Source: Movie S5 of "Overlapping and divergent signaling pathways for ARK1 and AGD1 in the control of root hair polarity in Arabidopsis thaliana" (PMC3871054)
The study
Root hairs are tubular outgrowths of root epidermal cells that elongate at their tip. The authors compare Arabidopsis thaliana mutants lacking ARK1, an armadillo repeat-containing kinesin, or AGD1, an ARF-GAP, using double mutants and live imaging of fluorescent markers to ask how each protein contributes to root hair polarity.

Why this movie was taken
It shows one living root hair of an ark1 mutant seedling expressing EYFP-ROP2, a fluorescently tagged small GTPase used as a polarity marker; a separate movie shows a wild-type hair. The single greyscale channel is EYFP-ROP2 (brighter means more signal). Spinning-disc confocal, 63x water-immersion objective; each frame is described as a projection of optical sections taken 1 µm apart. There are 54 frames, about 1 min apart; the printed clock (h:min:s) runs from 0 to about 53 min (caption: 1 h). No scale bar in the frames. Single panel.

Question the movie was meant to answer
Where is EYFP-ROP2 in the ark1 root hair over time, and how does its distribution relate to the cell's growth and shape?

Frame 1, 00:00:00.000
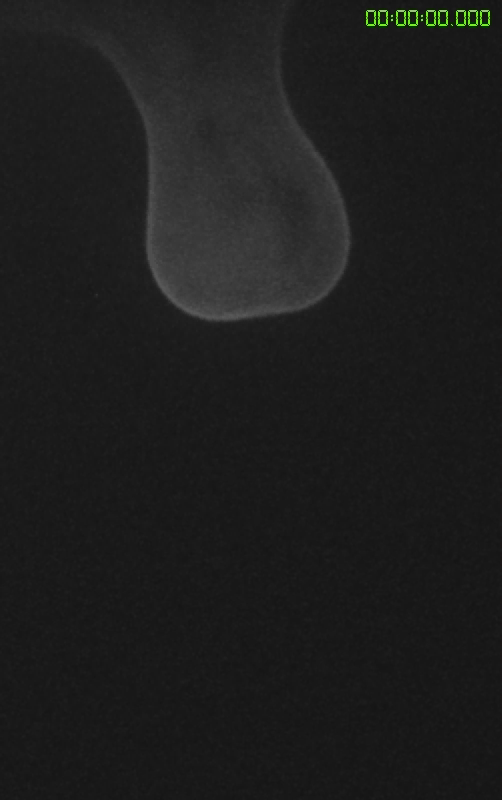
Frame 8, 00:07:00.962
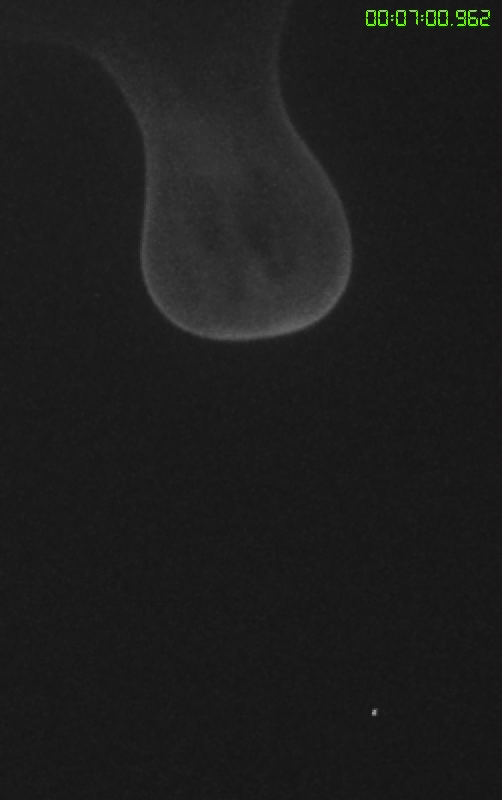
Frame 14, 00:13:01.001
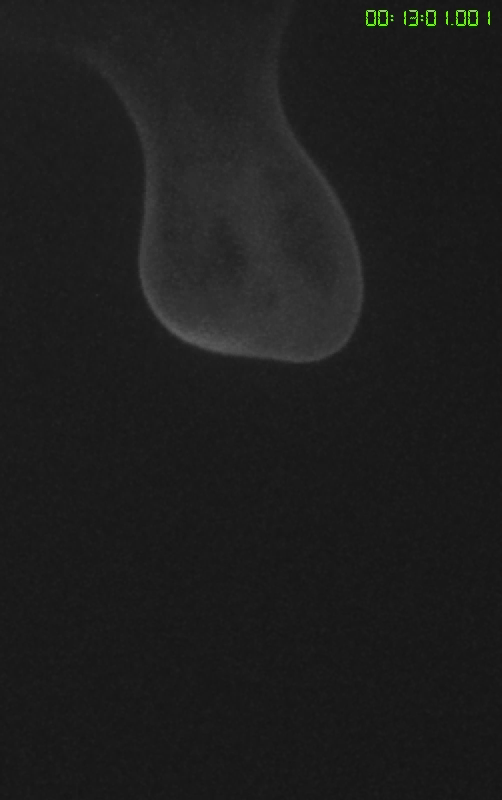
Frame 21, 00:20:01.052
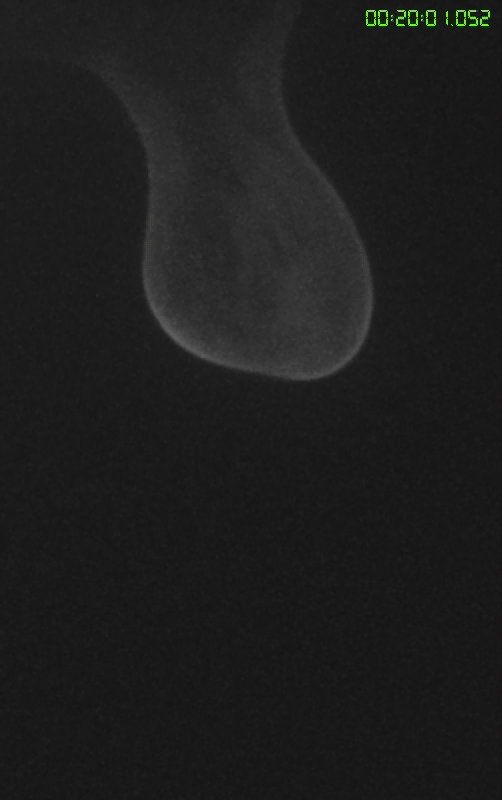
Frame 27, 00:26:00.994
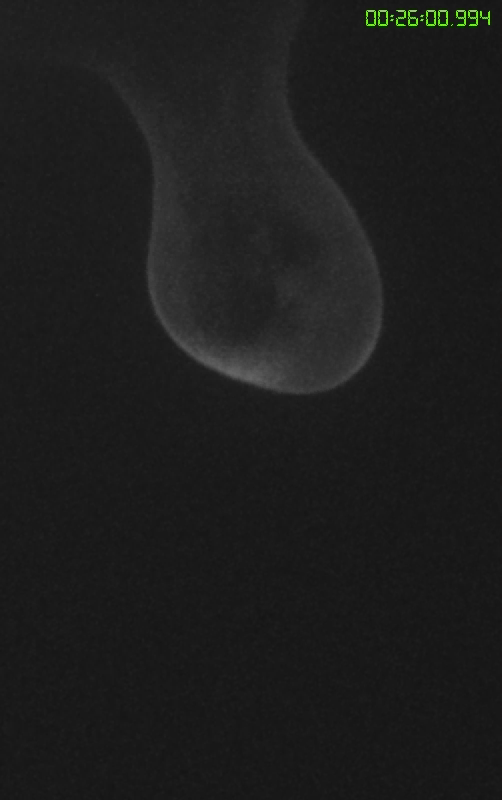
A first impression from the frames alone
Late acceleration may be a redistribution of a nearly constant expansion budget. Frames: tip advance is moderate while the front is broad, slowest in the middle of the movie, and fastest in the last few minutes, when the advancing zone is much narrower. By eye, advance rate times width of the advancing region looks roughly similar at the start and the end. Inference: loss of ARK1 may leave total secretion largely intact and disturb only where it is spent, so the hair looks slow because material goes over a wide wall. That would separate growth capacity from polarity. This is a rough reading of one outline in projection, and specimen drift adds error.

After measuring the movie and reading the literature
One hair's late speed-up: mainly narrower growth
In one mutant root hair the tip moved about 2.4 times faster near the end while estimated total growth rose far less or not at all, because growth was confined to a narrower patch; total growth was not constant over the movie, and two other mutant hairs did not clearly show the same thing.

A root hair normally stays a thin tube because new wall is added in a small patch at its apex. The first reader saw this ark1 hair advance as a broad dome, stall, then speed up as a narrower tip, and proposed that a nearly constant amount of growth was being spent over a smaller area.

What failed comes first. The budget is not constant: estimated surface and volume gain change 2-2.5 fold, with a swelling bout at frames 28-36 while the tip is slow. The pattern clearly repeats in 0 of 2 other ark1 hairs: the swelling hair slows as its total growth declines, and the waving hair seemed to fit until slicing was varied. Surface gain is 41-46% of one wild-type hair, so "secretion largely intact" is unsupported; secretion itself was not measured. The original z-stacks are unavailable.

The kinematics are partly as described. The specimen drifts about 43 px, supplying over two fifths of the apparent early advance. After correction the tip moves at 1.6, 2.7, 1.2, 1.6, 2.1 and 5.0 px/min in six blocks: a middle low and a late high.

One part survives, for one acceleration in one hair. From frames 37-45 to 46-54 tip speed rises 2.4-fold, corrected surface gain 1.0-1.15-fold, and volume gain falls by about a fifth; the advancing front narrows from about 185 to 107 px. The reader's refuting result, a strong late rise in surface or volume, is absent. But projected area rises 1.4-fold, swept area about 1.5-fold, and without drift correction surface also rises 1.4-fold. Narrowing is therefore the main contributor rather than the only one. The earlier fast burst, frames 9-14, is narrow too but comes with high swept area, and over the movie local speed and swept area rise together (rho 0.79). Overall tip speed shows no significant correlation with volume gain (rho 0.07, n=10).

The growth rate varies about 30% between 5-min windows, against 7-9% in the wild-type hair, but a straight tube is easier to measure than a leaning bulb, so some variation may be geometric.

Volume gain of 77-94% of wild type is curious, but one hair per genotype, and Movie 2 gave early surface gain at or above wild type on an approximate scale.

The source paper describes marker shifts; the passages read give no growth budget, and Fig. 5C stops at 33 min. Separating growth focus from growth rate is familiar, and ROP domains affect cell width in moss. What remains is one measured example; its cause is untested.

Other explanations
1) Drift makes the pattern. FOR: about 43% of raw early speed and about 1.1 px/min late is drift; the flatness of late surface gain depends on correction. AGAINST: late acceleration remains (4.96 vs 2.07), and even uncorrected, surface rises 1.4x against tip 2.7x. Whole cause: 0.05.
2) Growth capacity changes with time and sets speed together with width. FOR: 2-2.5-fold rate changes; frames 17-26 low in both speed and area; swept area rises with speed (rho 0.79); frame 9-14 burst. AGAINST as sole cause of the late rise: volume falls and corrected surface is nearly flat. As co-contributor over the movie: 0.7; as main cause of the late rise: 0.2.
3) Geometry error: non-round bulb, out-of-plane growth, neck bending. FOR: one projected outline; mean volume changes about 20% with axis. AGAINST: the high bout at 28-36 and low at 19-27 persist on 0-30 deg axes for surface. Could explain much of the 2-fold bumps: 0.3.
4) Wall loosening or turgor, rather than secretion, sets expansion. FOR: volume nearer wild type than surface in this hair. Untested; cannot be excluded.

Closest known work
Nearest opened: PMC2031828 (keyword passages): MRH2 kinesin and CA-rop2; its introduction notes that brief cytochalasin D broadens growing tips which then recover, and that oryzalin randomises direction without inhibiting elongation rate. Same: growth focus or direction separable from growth rate. Differs: no area or volume accounting in the passages read.
PMC3871054 (source, opened): same hair and mutant; polarity markers only.
PMC7606470 (keyword passages): ark1/ren9 hairs wavy, about 80% of wild-type length; final length, no live expansion budget.
PMC10625565 (keyword passages): moss ROP GAPs set ROP domain size and cell width, growth rates measured; different organism, no budget test seen.
PMC3353927 (abstract only): pollen-tube model balancing wall deposition and water entry.
Left as new: only the drift-corrected outline budget of one ark1 hair.

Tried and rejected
Global threshold outline leaked at the shoulder as signal faded, replaced by edge tracing. First contour cut the concave flank in frame 54, fixed by moving the centre. A batch gave no output, rerun as; the drift +/-30% part never printed. Movie 3: first pass gave near-constant volume gain over frames 1-26 despite changing speed, an apparent repeat; with other cuts and axes volume gain rose and correlated positively with speed (rho 0.29-0.78, significant in 3 of 6 settings), and its walls shift sideways up to about 17-25 px, so it is not used as support. Movie 2: per-frame volume and surface gain fall about 3-4 fold; bright early halo, no clock, not drift-corrected.

